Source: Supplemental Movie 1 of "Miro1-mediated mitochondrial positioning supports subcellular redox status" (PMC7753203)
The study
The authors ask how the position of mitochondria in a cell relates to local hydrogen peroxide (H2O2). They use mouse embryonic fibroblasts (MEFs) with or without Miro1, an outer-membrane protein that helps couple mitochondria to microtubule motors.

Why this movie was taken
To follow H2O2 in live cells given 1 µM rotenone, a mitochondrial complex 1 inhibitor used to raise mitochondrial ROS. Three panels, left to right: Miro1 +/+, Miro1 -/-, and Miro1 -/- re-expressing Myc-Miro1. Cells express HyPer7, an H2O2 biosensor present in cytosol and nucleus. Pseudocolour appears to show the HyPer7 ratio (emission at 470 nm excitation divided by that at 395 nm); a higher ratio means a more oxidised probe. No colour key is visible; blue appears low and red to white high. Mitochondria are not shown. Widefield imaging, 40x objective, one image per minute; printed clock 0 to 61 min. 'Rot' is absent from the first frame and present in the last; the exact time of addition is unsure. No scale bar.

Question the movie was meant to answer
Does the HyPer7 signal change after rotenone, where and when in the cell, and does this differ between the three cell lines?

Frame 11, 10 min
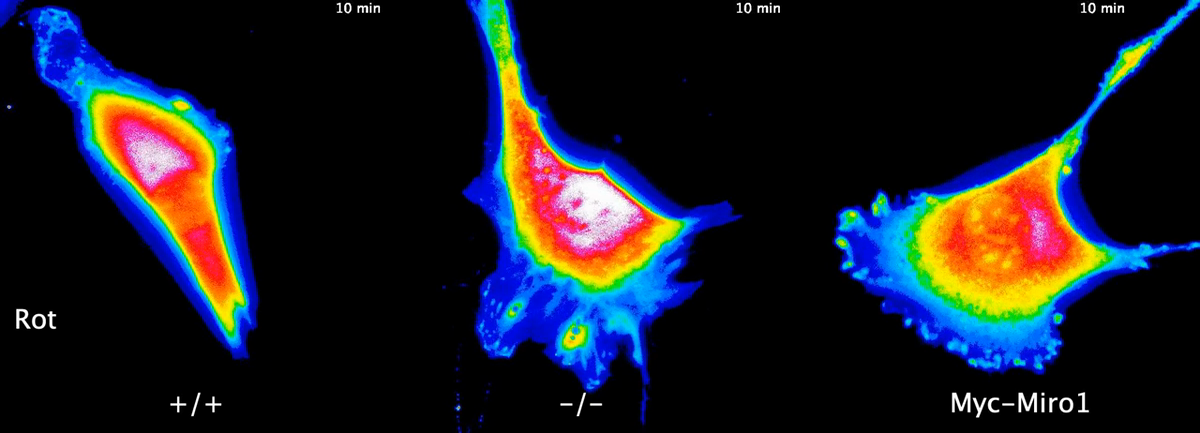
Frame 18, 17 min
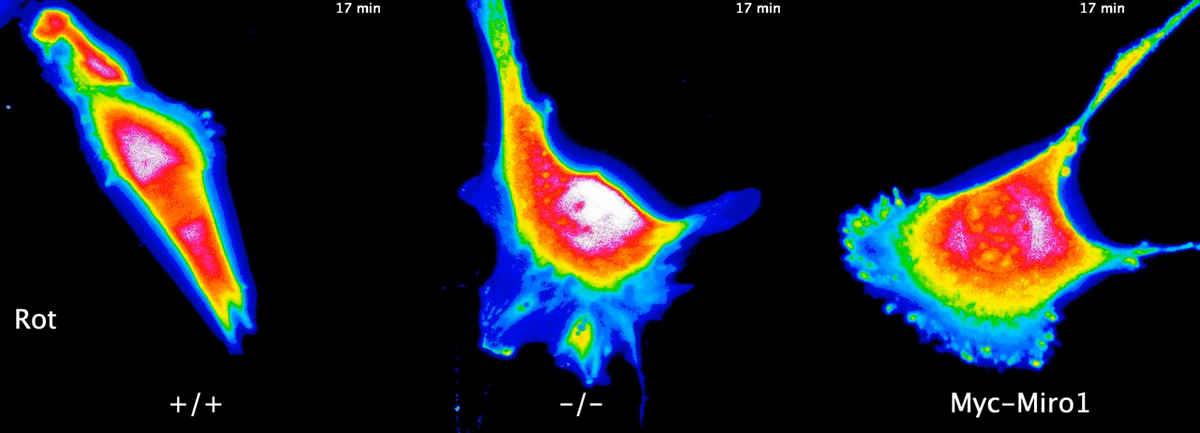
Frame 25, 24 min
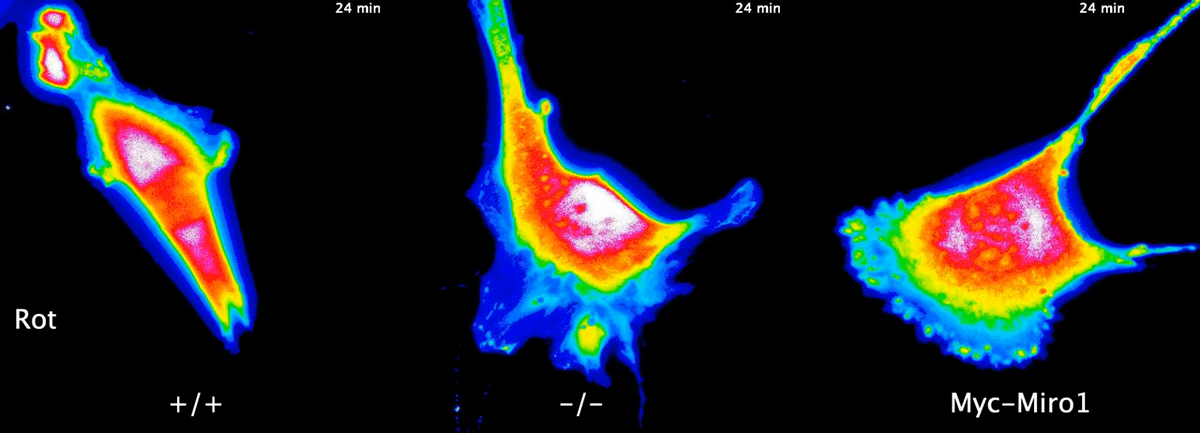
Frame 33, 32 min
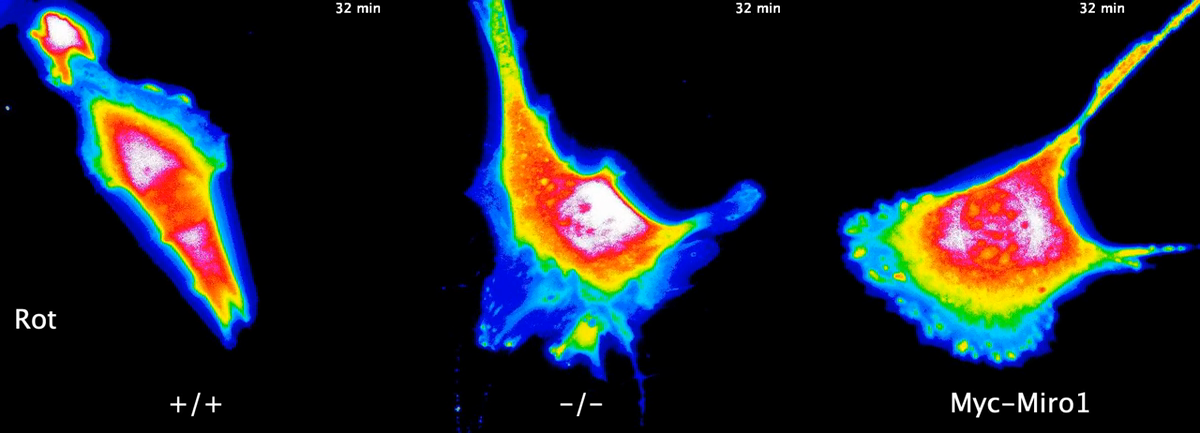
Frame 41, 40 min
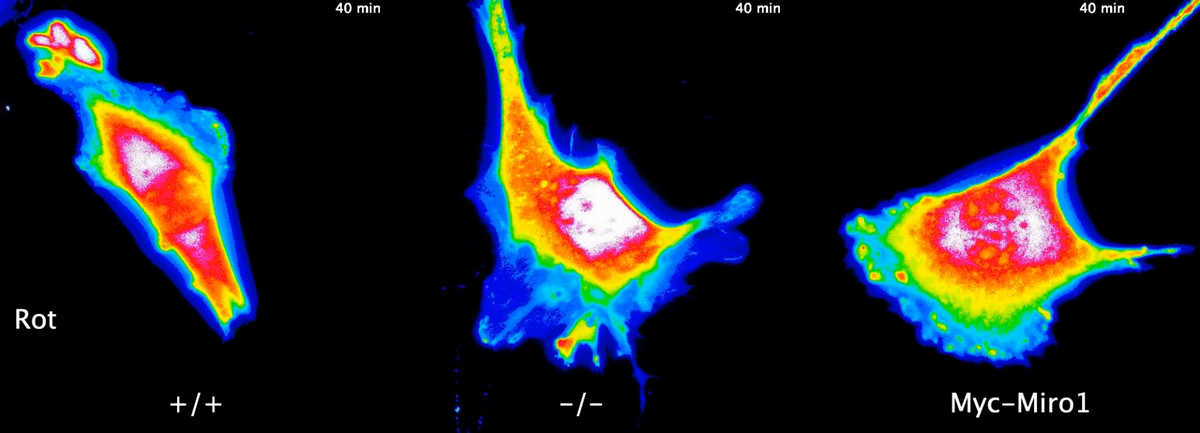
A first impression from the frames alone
A single compact high-signal spot appears in the cytoplasm, strengthens over several minutes and vanishes. Seen: a small round spot, stronger than the cytoplasm around it, is faint at about 19-20 min, clear from 22 to 32 min, weak at 33 min and gone at 34 min. It stays almost fixed and lies inside the cell body, unlike the many margin spots. The notes do not mention it. Established: a probe-free vesicle would look weaker than its surroundings, so a simple vacuole does not fit. Inference: it could be a local H2O2 source, such as a stressed mitochondrion or a signalling endosome. It could also be a dorsal microvillus or small ruffle seen end-on, or an object lying on the cell. Its gradual rise and quick loss, without any change nearby, make it the best candidate here for a discrete event.

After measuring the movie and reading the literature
A brief bright dot inside one cell
In one of three filmed cells, one dot roughly 2 µm wide slowly brightened for about 11 minutes and faded within about 4, and without the separate colour channels it cannot be told whether it is extra probe (more likely) or a local burst of hydrogen peroxide.

One dot, in one of three cells, is real. In smooth cytoplasm of the Myc-Miro1 cell, between the nucleus and the lower right margin, a compact spot becomes measurable at about 18-19 min, brightens steadily, peaks at 30-31 min and is back to baseline by 35 min. At peak it stands about 30% above its starting level on an approximate linear colour scale while its flanks barely change. It is about 2 µm wide if the figure's scale bar applies, and widens as it brightens. Drift and frame splices do not explain it. Of 20 interior detections across the three cells, it is the only compact bright dot on smooth cytoplasm, although its amplitude is not exceptional against fluctuations elsewhere. It also appears, without an arrow, in the 30-minute panel of Fig. 2A, from the same recording.

Its cause is untested. The separate 470 and 395 nm images, a z-stack, organelle labels and an H2O2-insensitive probe are all missing, so I answer 'cannot tell'. I lean, at about 60%, towards extra probe in that column of the cell: a small bump or ruffle on top, or a clump of probe. The displayed values in this cell collapse when focus is lost, vesicle-like dots look low, and the ratio image in Fig. S3 resembles the single-channel images. From general knowledge, oxidised soluble HyPer7 should spread out of a 2 µm spot long before 15 minutes pass.

Some evidence goes against that reading. Blur alone does not reproduce the focus loss: the summed signal falls about six-fold, and blur must be combined with a constant subtraction or scaling to fit. So the display is sensitive to focus or background, but I have not shown that it is plain intensity. The display also brightens with glucose oxidase in Fig. S1, so it does respond to H2O2, and the dot has no visible track to the ruffling margin. I give a true local H2O2 source about 15%, and a particle on or in the cell about 15%.

The other movie cannot test it. The paper discusses spikes at peripheral ruffles and protrusions; I found no mention of an interior dot. The nearest opened work shows H2O2 release from single mitochondria with targeted probes and ratio artefacts from thickness and background. Only this dot's time course is new. The test is simple: inspect both raw channels at this position in frames 20-36. Both rising means extra probe; opposite changes mean oxidation.

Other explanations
1. Local H2O2 source (mitochondrion, endosome, NADPH oxidase patch), about 15%. For: display responds to H2O2; rotenone oxidises PRX3 in Myc-Miro1 cells (Fig. 3); single-mitochondrion H2O2 release is published. Against: soluble-probe diffusion (inference); 1 event in 1 of 3 cells; no halo in the flanks; no mitochondrial label.
2. Debris or autofluorescent particle on or in the cell, about 15%. For: compact, nearly fixed, vanishes. Against: gradual growth in place.
3. Object moving into focus, about 7%. Against: width grows as it brightens; no matching focus change in the cell at f19-36.
4. Compression, noise, splice or drift, about 3%. Against: smooth over about 15 frames, body drift under 0.3 px, no frame jump; also present in Fig. 2A, though that figure is from the same recording and is not an independent event.
5. Simple probe-free vacuole: not supported, since vesicle-like dots look low here.

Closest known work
Nearest opened: PMC7753203 (source; text passages and figures): the same dot is visible in Fig. 2A, undiscussed; peripheral spikes are described. What is left as new is only the time course of this one dot. PMC10533892 (opened, passages): optogenetic ROS in single mitochondria with targeted HyPer7, and release into cytosol and neighbours about 1 µm away. Same: organelle-scale event. Different: targeted probe, imposed source, identified mitochondria. PMC8418531 (opened, passages): ratio artefacts from thickness, background subtraction and out-of-focus widefield light. Same: background and thickness distort ratios. Different: FRET, mainly cell edges. Abstract openings only: PMC8148214 (mitochondria-to-cytosol H2O2 gradient, fission yeast), PMC8042924 (Rac1 dorsal ruffles).

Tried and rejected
The moving DoG peak search locked onto the body edge outside f28-34, so fixed-position measures were used. Fixed-pixel excursion map: the dot ranks third in its cell (5.60; the top two, 6.65 and 5.79, peak at f12-13 just after refocus), with larger excursions in the +/+ (5.98) and -/- (7.56) cells; amplitude alone is not exceptional. Ruffle link: no continuous track in the kymograph. mmc2 spot search: dominated by overlay and edges. Pure-blur model of the focus loss: rejected, which weakens my own intensity argument. Six literature searches on HyPer spots, ruffles and rotenone found no match for an interior dot.

